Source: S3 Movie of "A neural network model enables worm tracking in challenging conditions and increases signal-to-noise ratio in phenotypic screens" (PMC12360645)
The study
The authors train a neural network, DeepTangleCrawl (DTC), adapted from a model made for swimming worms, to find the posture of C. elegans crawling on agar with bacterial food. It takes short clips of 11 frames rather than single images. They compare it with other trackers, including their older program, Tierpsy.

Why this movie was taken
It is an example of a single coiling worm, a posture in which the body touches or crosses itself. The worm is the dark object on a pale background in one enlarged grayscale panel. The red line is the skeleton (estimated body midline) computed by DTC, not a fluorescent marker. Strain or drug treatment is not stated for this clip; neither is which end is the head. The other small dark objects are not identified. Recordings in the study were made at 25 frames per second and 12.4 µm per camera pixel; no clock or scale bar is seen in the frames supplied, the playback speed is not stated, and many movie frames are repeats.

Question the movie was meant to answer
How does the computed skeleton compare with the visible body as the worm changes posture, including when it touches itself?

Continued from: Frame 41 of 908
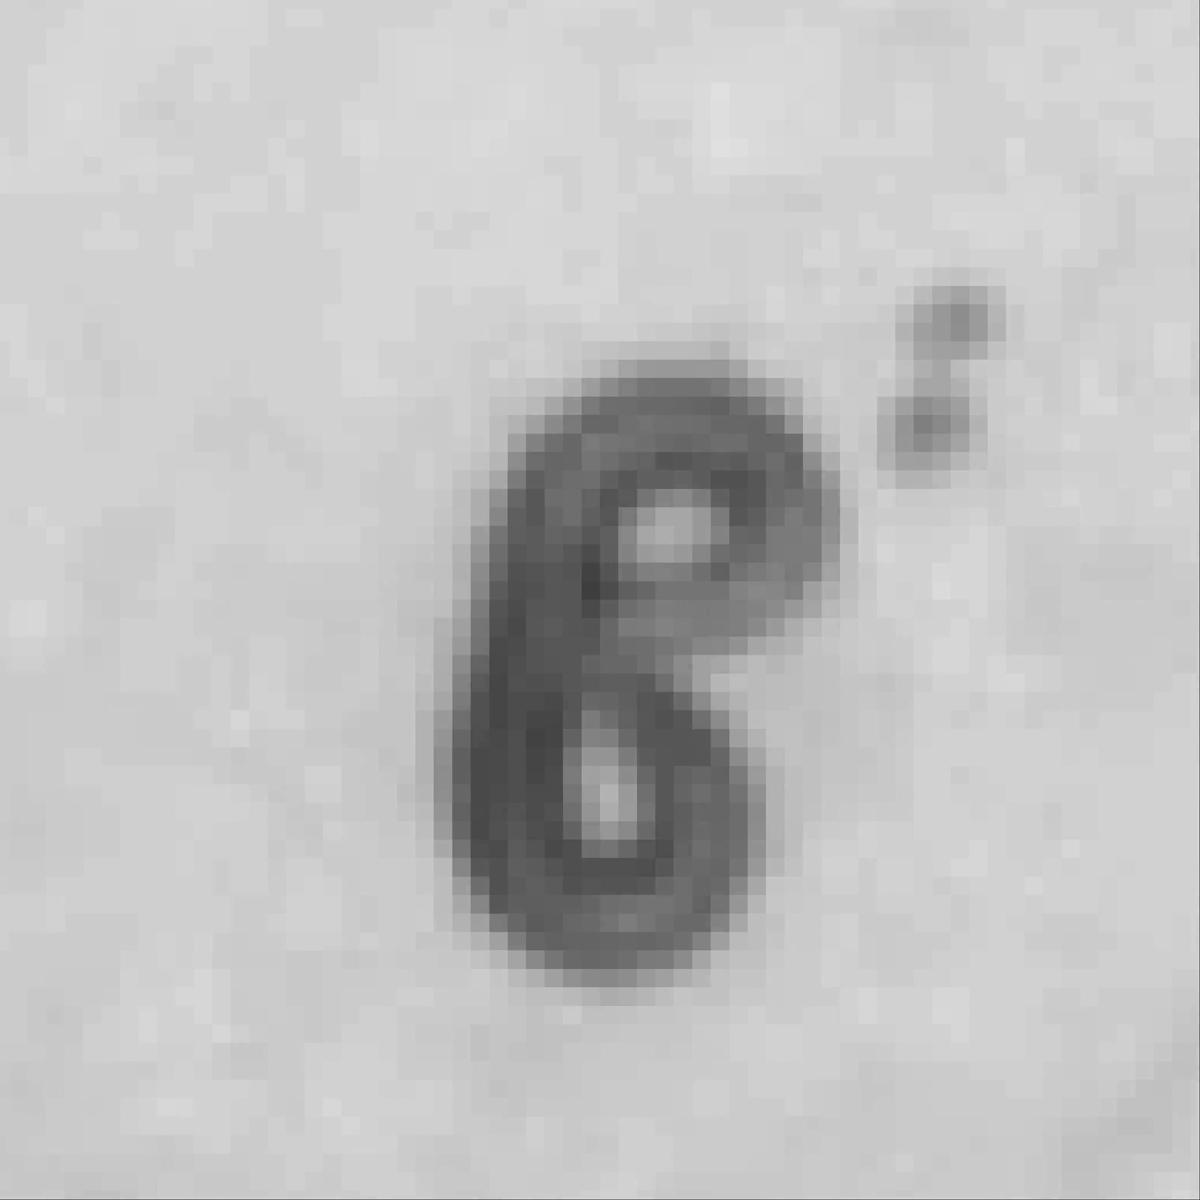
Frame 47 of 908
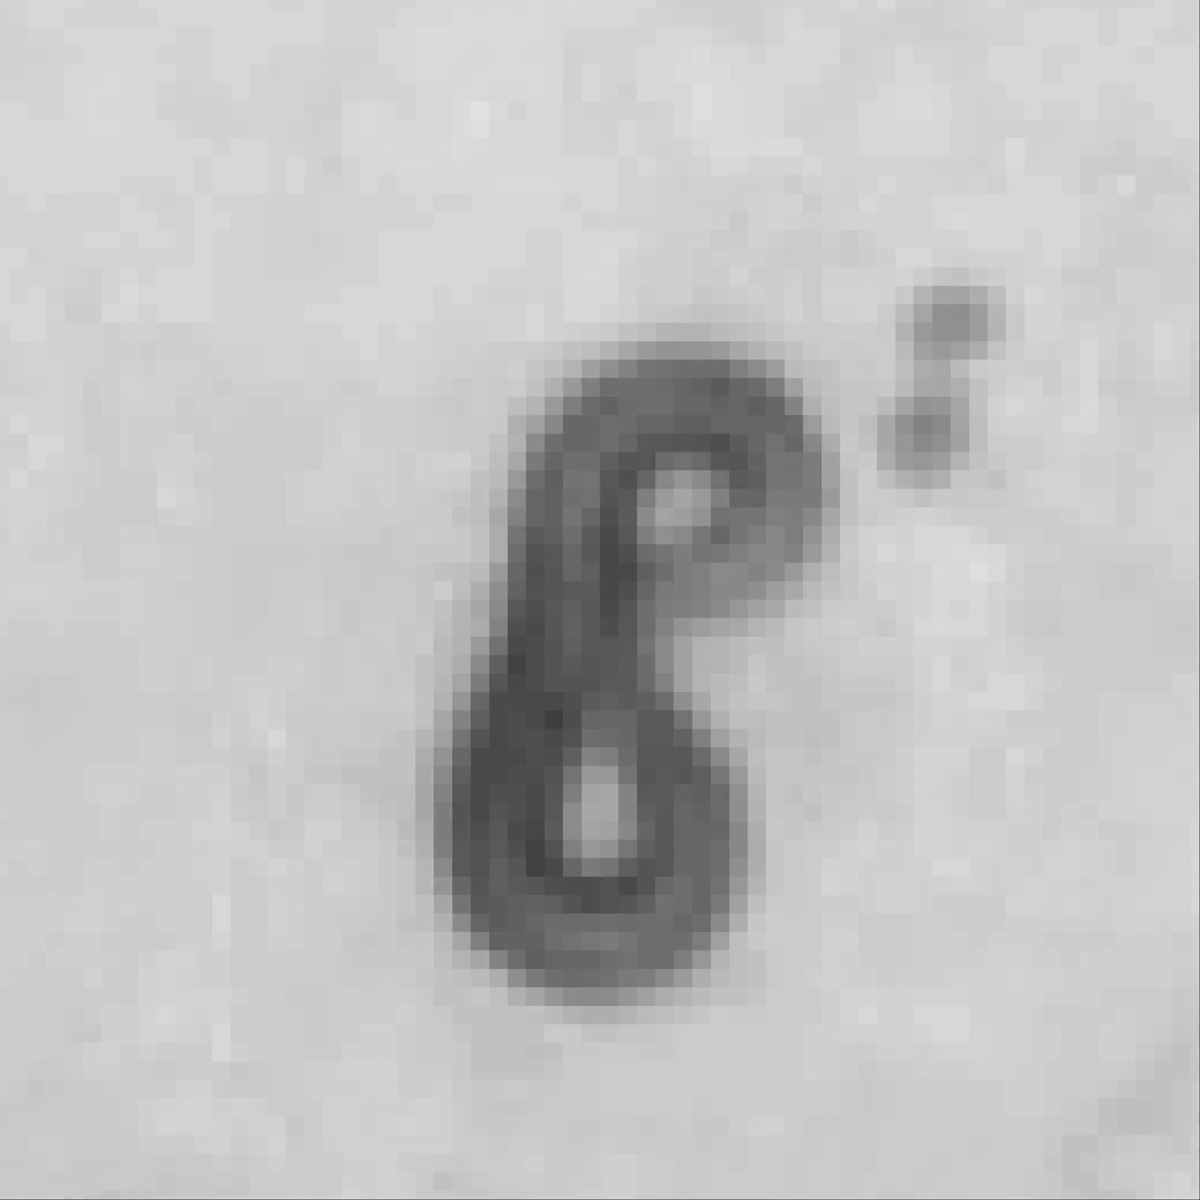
The worm carries its mid-body past straight into a shallow counter-bend, so the two coiled halves now sit at either end of a narrow neck. The outer flank gains an inward dip and the notch opposite opens wider, gradually at first and clearly by the end. Opposite-side muscle is probably shortening here while the curl-side muscle relaxes, although elastic recoil of the cuticle could contribute. This brings back the kind of counter-bend lost earlier, but one reversal does not establish a travelling wave.

The paler end curls a little tighter: its floor lifts away from the first loop and the enclosed agar patch shrinks to about half. The first loop moves away with its pocket unchanged in size, so the tightening is confined to the paler end. The neck is wider than one body-width but narrower than two, so the tapered darker end probably lies alongside the flank, which weakens the case for crossing.

Still no skeleton is drawn, even though the loops are now easier to tell apart.

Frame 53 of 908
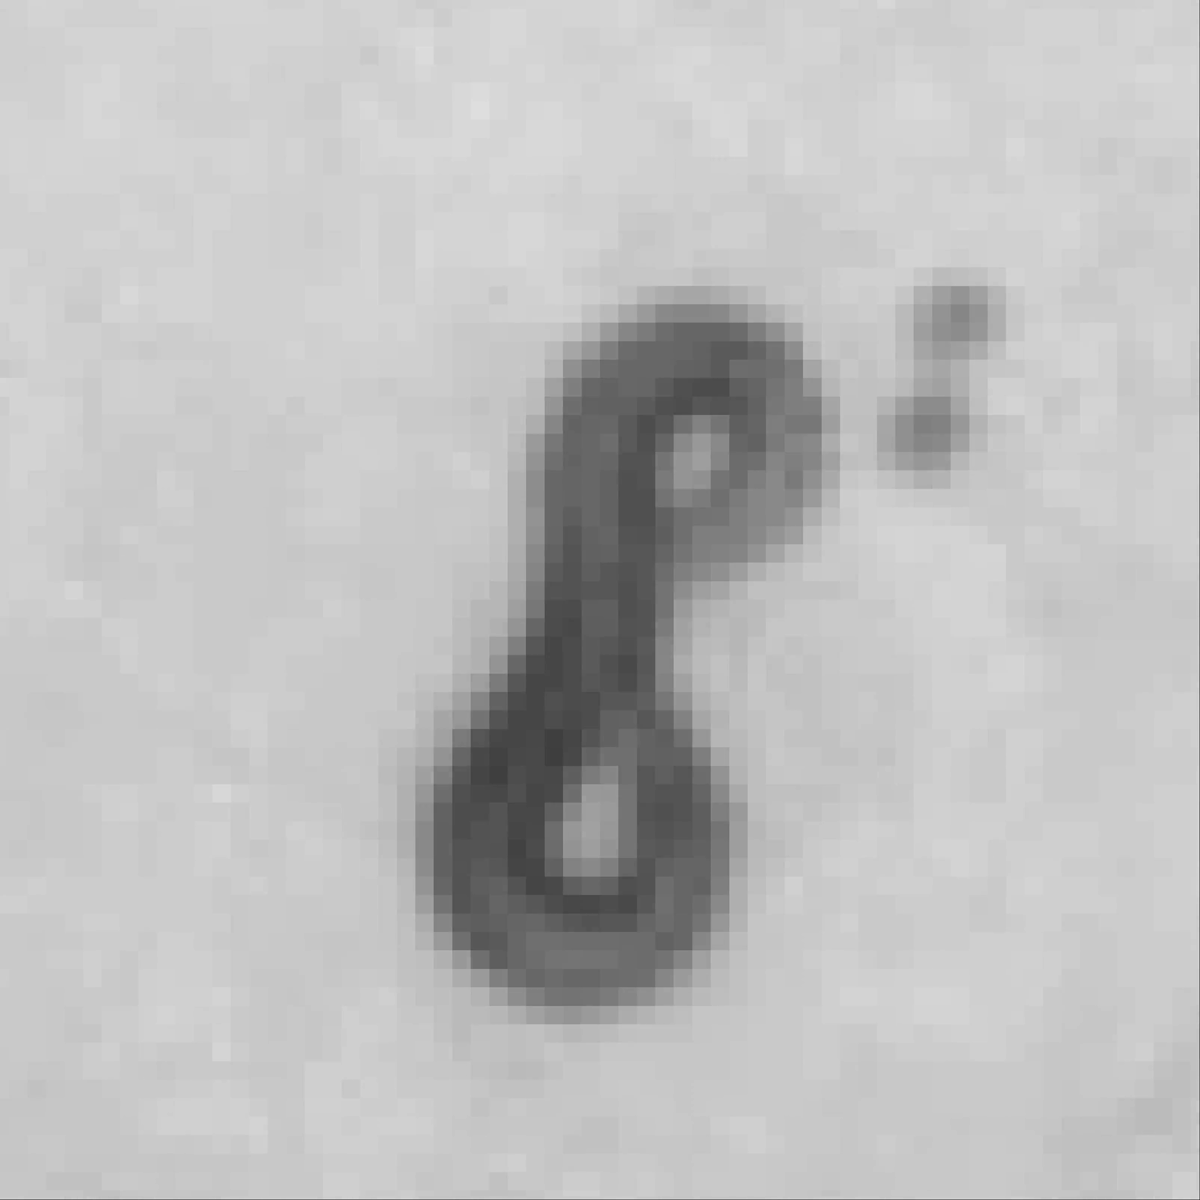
The worm draws its two coiled halves farther apart, so a longer, slimmer neck now joins them. The paler-ended coil moves steadily away from the larger loop, by about a quarter of its own width, while nearby specks stay put. Its agar pocket shrinks further and its tip still meets the flank, so the end is still curled and not yet released. Curl-side muscle is probably still shortened there, while opposite-side muscle sustains the deepening counter-bend in the neck.

The larger loop keeps its outer width, although its pocket leans and narrows toward the neck. Body may therefore be sliding through this loop and feeding the neck, which would suggest crawling led by the paler end. Straightening alone could also separate the coils.

The neck's upper part is now only about one body-width wide, so the darker end probably no longer lies beside it as I suggested earlier, and may end nearer the larger loop. This fits withdrawal, but that tip is not visible. No skeleton is drawn.

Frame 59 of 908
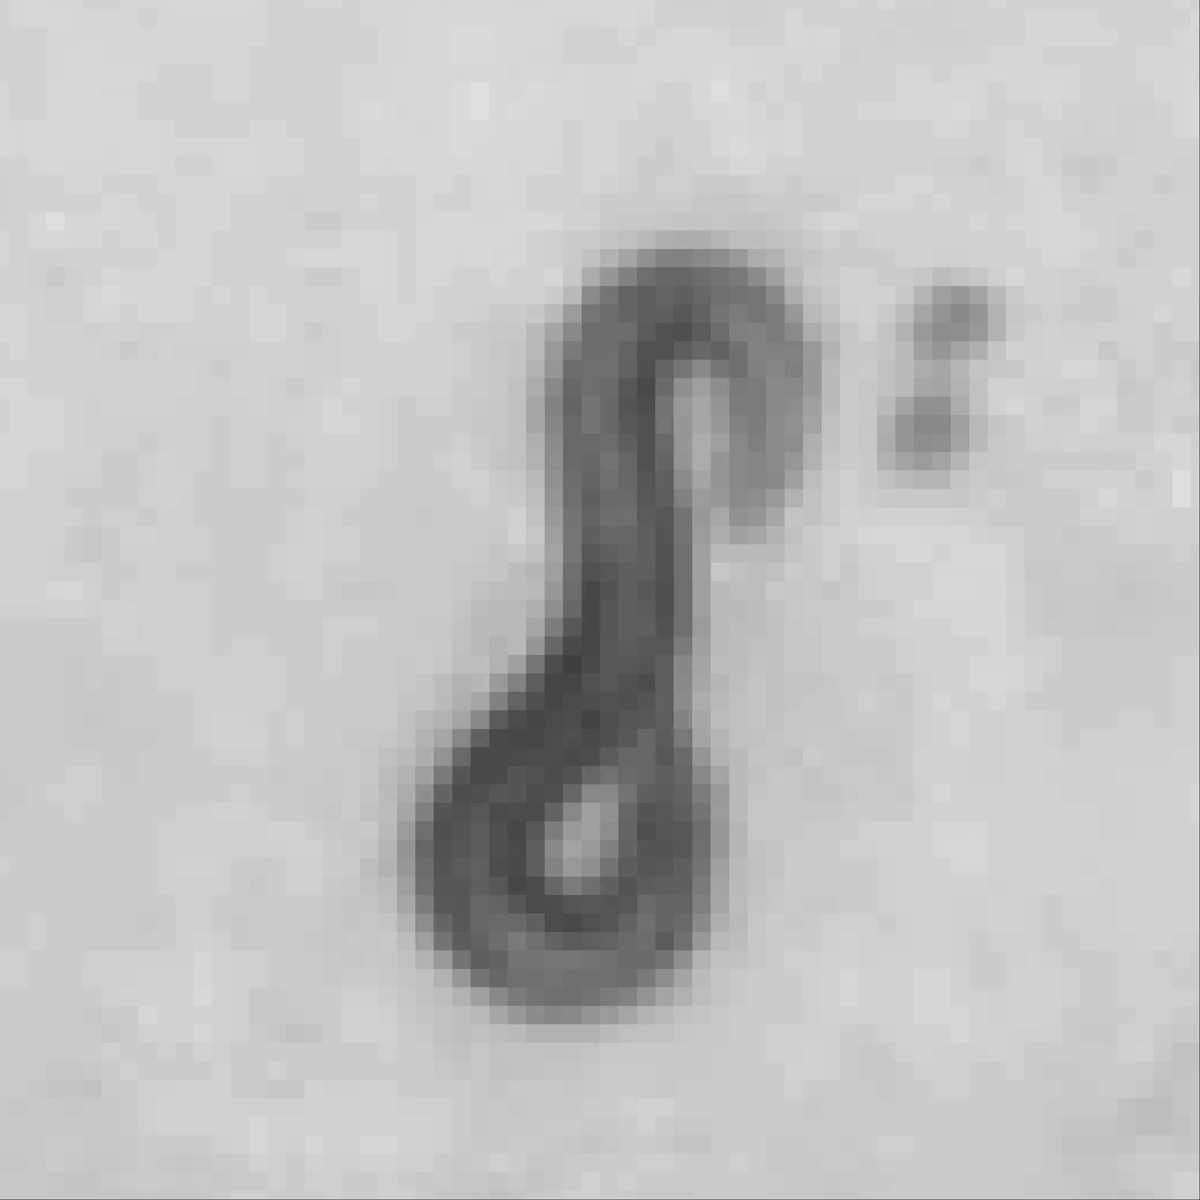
The worm releases its paler end from its own body, turning that coil back into an open hook. The agar pocket first lengthens while the tip still meets the flank. The tip then swings outward, and by the end a narrow gap separates it from the neck. Curl-side muscle near the tip is probably relaxing, helped by opposite-side contraction or recoil of the pressurised cuticle, while shortening persists at the top of the hook.

The hook's top moves away from the larger loop and the neck lengthens, its counter-bend clearer, but the arm beyond the bend gets shorter. The bend has therefore probably shifted toward the tip, so the longer neck need not be body fed from the larger loop, which weakens the sliding I proposed earlier. That loop stays closed at much the same size, and the darker end remains unresolved where it closes. The uncoiling is so far confined to one half.

Still no skeleton is drawn, although one end is now clearly visible.

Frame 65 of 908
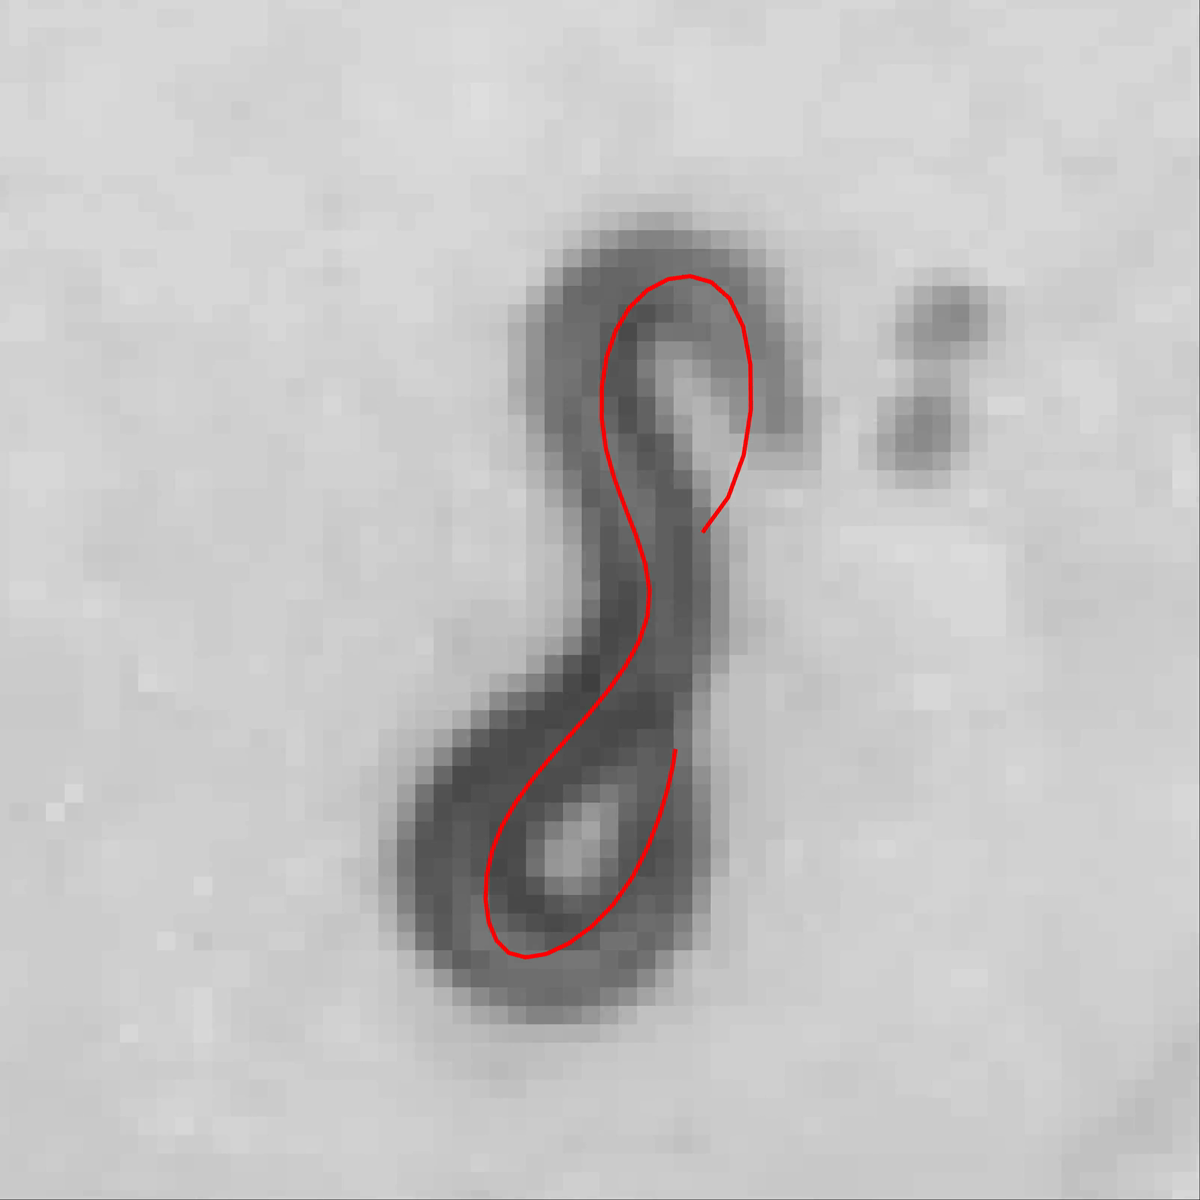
The worm keeps opening its paler-ended hook while deepening the counter-bend in the neck. The tip steadily backs away and swings clear of the neck, and the pocket turns into a wider notch. The upper neck bows one way and the lower neck the other, so muscle on the side opposite the curl is probably still shortening there. The arm beyond the hook's peak shortens again, supporting a bend shifting toward the paler tip. If that end is the head, this direction would suit backward crawling. Yet the larger loop barely changes, so whole-body sliding is not shown; the sharper S could take up some of the length.

The skeleton returns as the hook opens and captures the S, running close to mid-body along much of it. Its free end still reaches past the visible tip, first onto the neck and later just touching its edge. It also overshot while the hook was closing, so simple delay cannot explain the error. Its other end stops near the loop's closure, where the true end remains hidden.

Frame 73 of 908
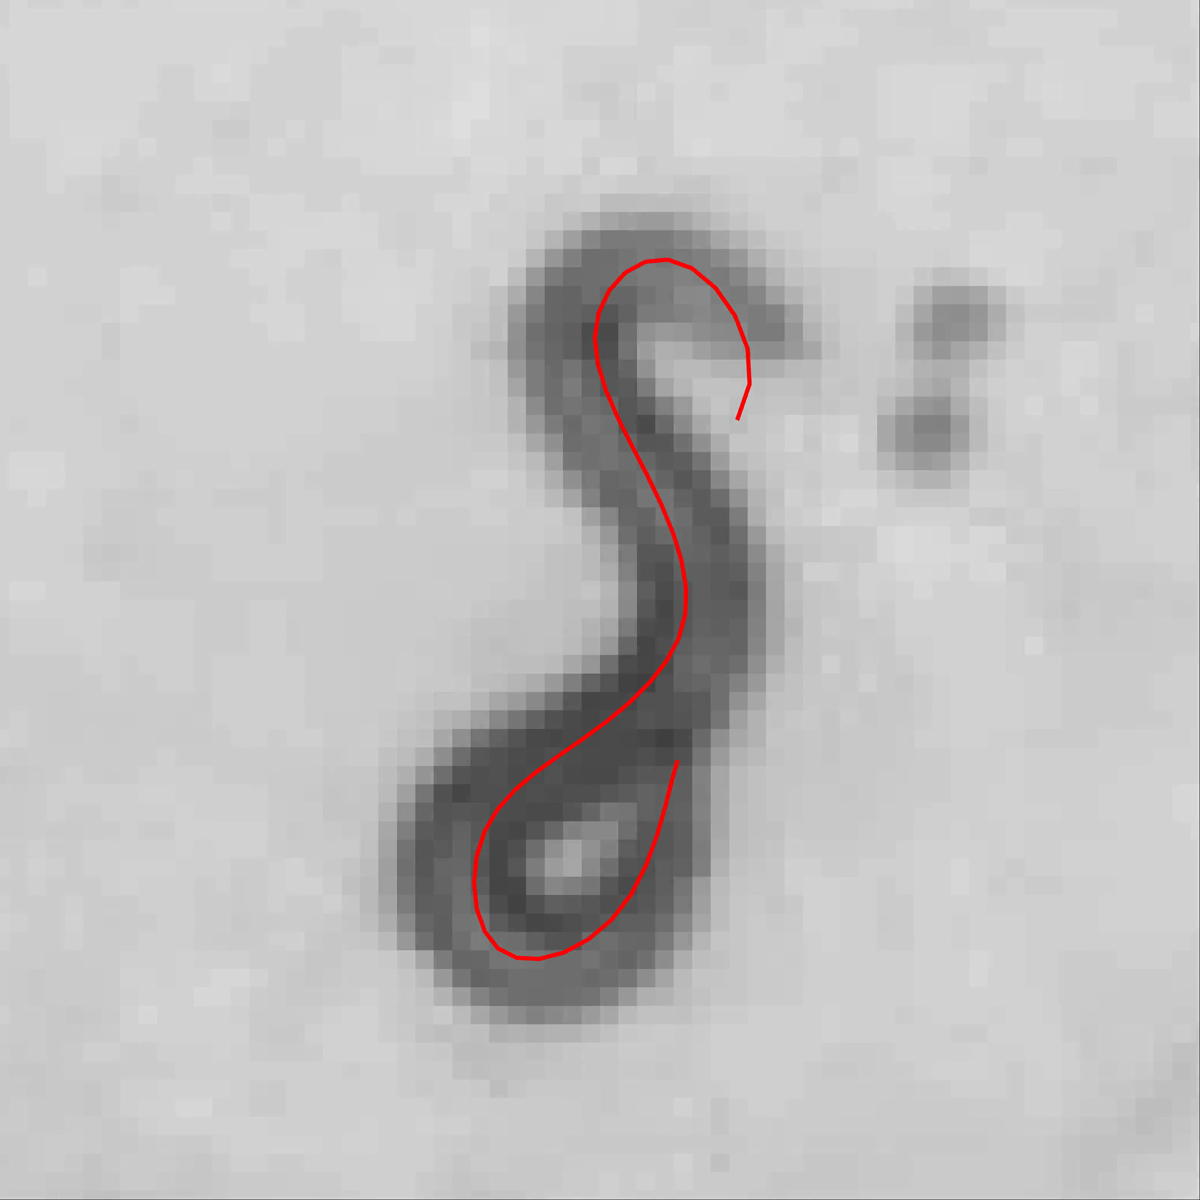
The worm is deepening the counter-bend in its neck while its paler-ended hook shortens and opens into a wide-mouthed curve. The neck's outer bulge steadily grows by a fraction of a body-width and now overhangs the larger loop, so muscle on the neck's concave side is probably still shortening. The paler tip retreats almost straight back along the line its arm occupied, which suggests it is partly being drawn in by body taken up in the S, as well as swinging open through relaxation. The counter-bend grows roughly in place rather than moving toward the tip, which weakens my case for a travelling bend and backward crawling. The larger loop stays closed with little change in size, so the worm has not yet moved as a whole.

The skeleton now runs near mid-body through the S and loop, but its free end still curls off the body into the hook's open mouth, exaggerating the bend.

